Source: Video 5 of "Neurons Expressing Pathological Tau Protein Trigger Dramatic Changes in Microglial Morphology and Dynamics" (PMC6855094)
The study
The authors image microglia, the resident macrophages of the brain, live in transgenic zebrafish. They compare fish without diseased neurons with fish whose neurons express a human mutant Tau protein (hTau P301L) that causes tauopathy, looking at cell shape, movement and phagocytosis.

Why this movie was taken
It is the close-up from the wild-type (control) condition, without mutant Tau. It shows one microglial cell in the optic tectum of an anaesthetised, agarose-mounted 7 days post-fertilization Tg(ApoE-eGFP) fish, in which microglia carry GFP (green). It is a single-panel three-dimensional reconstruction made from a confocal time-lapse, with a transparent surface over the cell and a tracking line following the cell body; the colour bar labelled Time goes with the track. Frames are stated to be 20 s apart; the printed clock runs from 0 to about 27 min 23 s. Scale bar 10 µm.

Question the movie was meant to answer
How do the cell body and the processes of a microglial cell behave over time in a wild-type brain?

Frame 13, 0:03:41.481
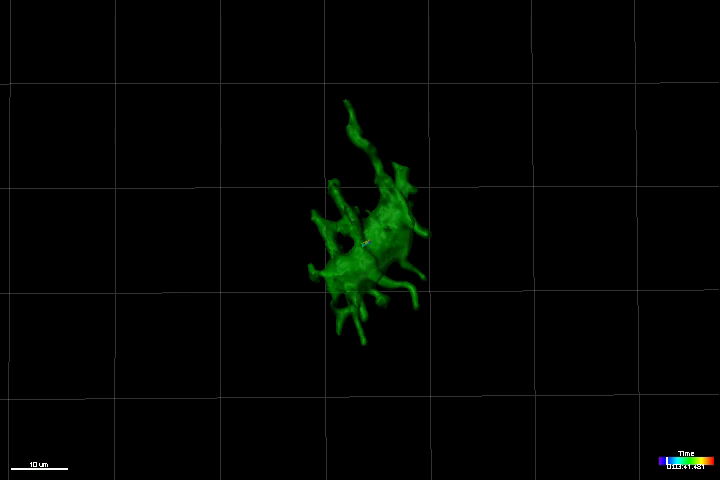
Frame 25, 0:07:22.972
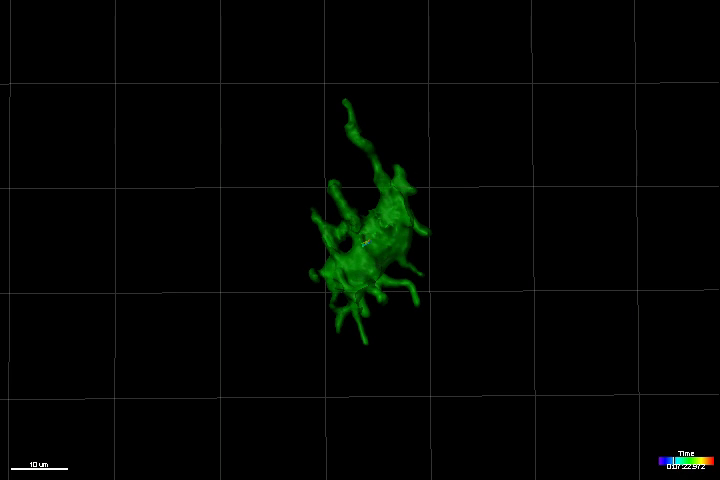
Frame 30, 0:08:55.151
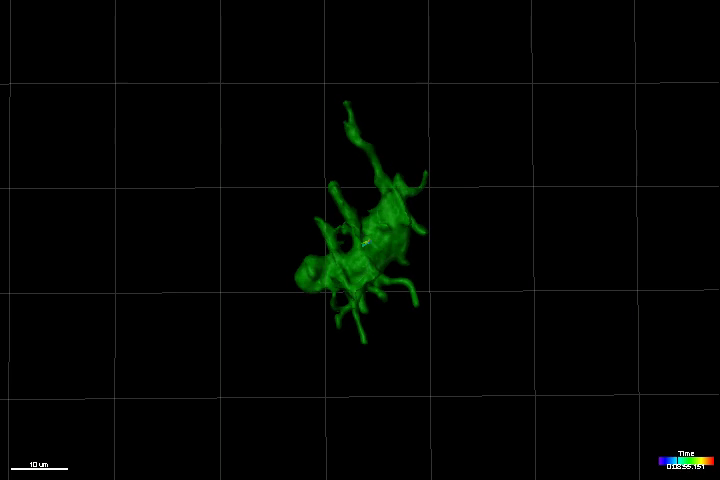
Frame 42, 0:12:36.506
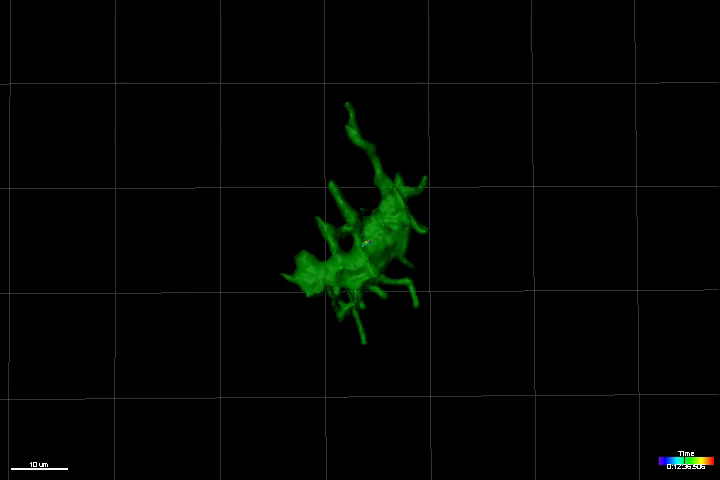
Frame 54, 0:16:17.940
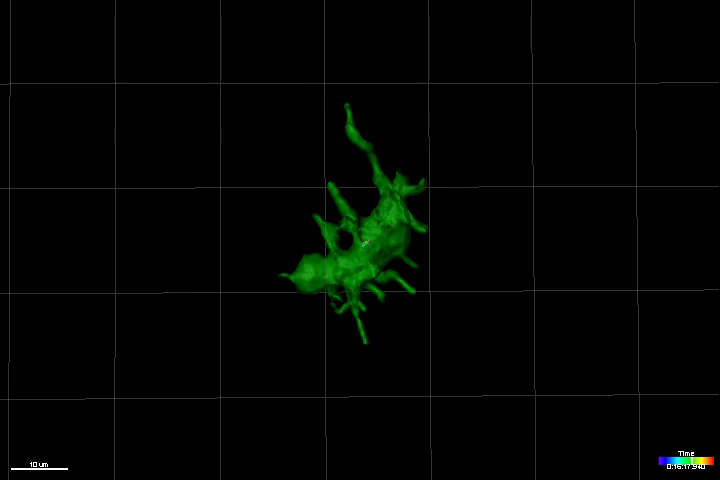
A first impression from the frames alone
A thin-necked side bulb inflates into a soma-sized swelling within about a minute and then persists. Frames show a bulb of 1-2 µm, apparently joined by a sub-threshold neck, rejoining the body (frame 26). It becomes a pointed advancing mass (frame 28) and then a rounded, dimpled knob of about 6-7 µm on a broad neck (frames 30-31). It never fully collapses before the end of the movie and later becomes an exploring front. Thin-process surveillance does not predict so large a local volume gain from so thin a process. A simple bleb would normally retract within minutes. Inference: cytoplasm flowing in, a lamellar front, or a phagocytic cup closing on an unlabelled target. No cargo is visible, so these stay unresolved.

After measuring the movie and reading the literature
Brain immune cell's thin process becomes a knob
In one immune cell of a healthy zebrafish larva's brain, a short thin process widens into a rounded 6-micrometre knob in just over a minute and stays for the rest of the film; it resembles the bulb- or cup-tipped processes such cells are already known to make, and what causes it cannot be told from this film.

The cause of this swelling cannot be settled here: the deciding test, raw slices or a marker for a swallowed target, is not available. What is seen is one event in one wild-type microglial cell.

A short thin process is present on the lower lobe from the first frame. At about 7.5 minutes it abruptly widens. Between frames 26 and 30, 74 s, projected area rises from 186 to 941 px and inscribed diameter from 1.8 to 6.0 µm; the neck broadens too. The rise holds at three display thresholds and is the largest local gain in the movie. The apparent gap in frames 23-25 is best read as a neck too thin to render. The knob peaks near frame 48, shrinks slowly to 5.0 µm and sprouts thin processes. It is not soma-sized: about 14-18% of the remaining thick area.

Comparable events occur in the one other wild-type movie: by eye, one process end turns bulbous within 30 s and later opens as a cup and closes to a ring, and a second cell forms a knob. The authors' Supplementary Figure 1A shows this very knob at 15 and 28 minutes without remark; text and legends discuss only the stationary body.

Zebrafish spinal microglia rendered with the same software are described with bulbous-tipped processes and bulbous protrusions tipped with phagocytic cups. Larval tectal microglia make about ten cups an hour and extend processes at 6-12 µm/min; the front here moves at about 7 µm/min. Such an event is therefore expected, not surprising.

My first choice, narrowly (about 0.45), is a phagocytic cup or attempt on an unlabelled target; a cytoplasm-filled exploratory bulb follows (about 0.42). The dimple is deeper than every body patch in frames 30 and 31, but within the body's range in frames 28, 29, 32 and 33, and the knob is smoother than the body afterwards. Unlike published phagosomes, and unlike the captured neuron in Figure 3B, it is not carried inward. Control cells in this paper do engulf neurons (Figure 3D), so a target is plausible. The rest of the cell loses projected area as the knob grows, but this depends on threshold (lowest of 77 windows at two thresholds, fifth at the third), follows a falling trend and lies mostly at process tips; transfer from the soma is untested. Bleb, second cell and artefact are each unlikely.

What remains new is small: timing and at least 19 minutes' persistence of one knob on one cell.

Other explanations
1) Cytoplasm-filled bulb or exploratory pseudopod with no target: about 0.42. For: broad neck, gradual brightening, persistence, later filopodia, smoother than the body after frame 35. Projected area elsewhere falls as the knob grows (-807 px, lowest of 77 overlapping windows at threshold 45). Against that support: only 5th of 77 at threshold 70, a falling trend from the start, loss mostly at process tips and edges, and area is not volume. Transfer from the soma is therefore untested.

2) Pressure bleb: about 0.05. For: fast and rounded. Against: pointed and dimpled stages, lasts 19 min, sprouts processes. No actin or membrane marker to test it.

3) Second GFP cell, or material entering the imaged depth: about 0.04. Against: stepwise growth from a process present since frame 1, no approaching body. Depth entry cannot be excluded without slices.

4) Rendering or threshold artefact: about 0.04. Against: three display thresholds agree, and the authors' other rendering shows the knob at 15' and 28'. It does explain the missing neck in frames 23-25.

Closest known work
Nearest: PMC4553390 (opened, keyword passages). Zebrafish spinal microglia have bulbous-tipped processes that extend and retract over minutes without injury, and in Imaris rendering form bulbous protrusions tipped with phagocytic cups. Same: form, rendering, minutes timescale. Differs: spinal cord; the cups follow laser killing of neurons.

PMC9674339 (opened): larval tectal microglia, about 10 cups per hour, 40% aborted, phagosomes at branch tips or the body. Same organ, cell and speeds. Differs: about 3.5 dpf, labelled corpses, successful phagosomes move to the soma.

Left as new: only the timed onset and the stay of at least 19 min with later filopodia, in 1 process of 1 cell.

PMC6855094 (source, opened): pictures the knob without comment. PMC10820749 and PMC13125305: search results only, not opened. Bulbous microglial contacts with active tectal neurons are recalled from memory and were not found in three searches: a lead only.

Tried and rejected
Mass balance between knob and the rest of the cell: lowest of 77 overlapping windows at thresholds 35 and 45, but 5th at 70 and on a falling trend; not used as proof. Dimple control: supports a real dimple in 2 of 18 frames (30, 31), nearly in 34, not in 28, 29, 32, 33, and the opposite afterwards; this lowered the cup probability from 0.55 to 0.45. Automatic size and hollowness in Video 1: boxes caught neighbouring structures, numbers discarded. Repeated frames or jump: none found. Second cell: not seen. A hollow inside the knob: not testable on a rendered surface.

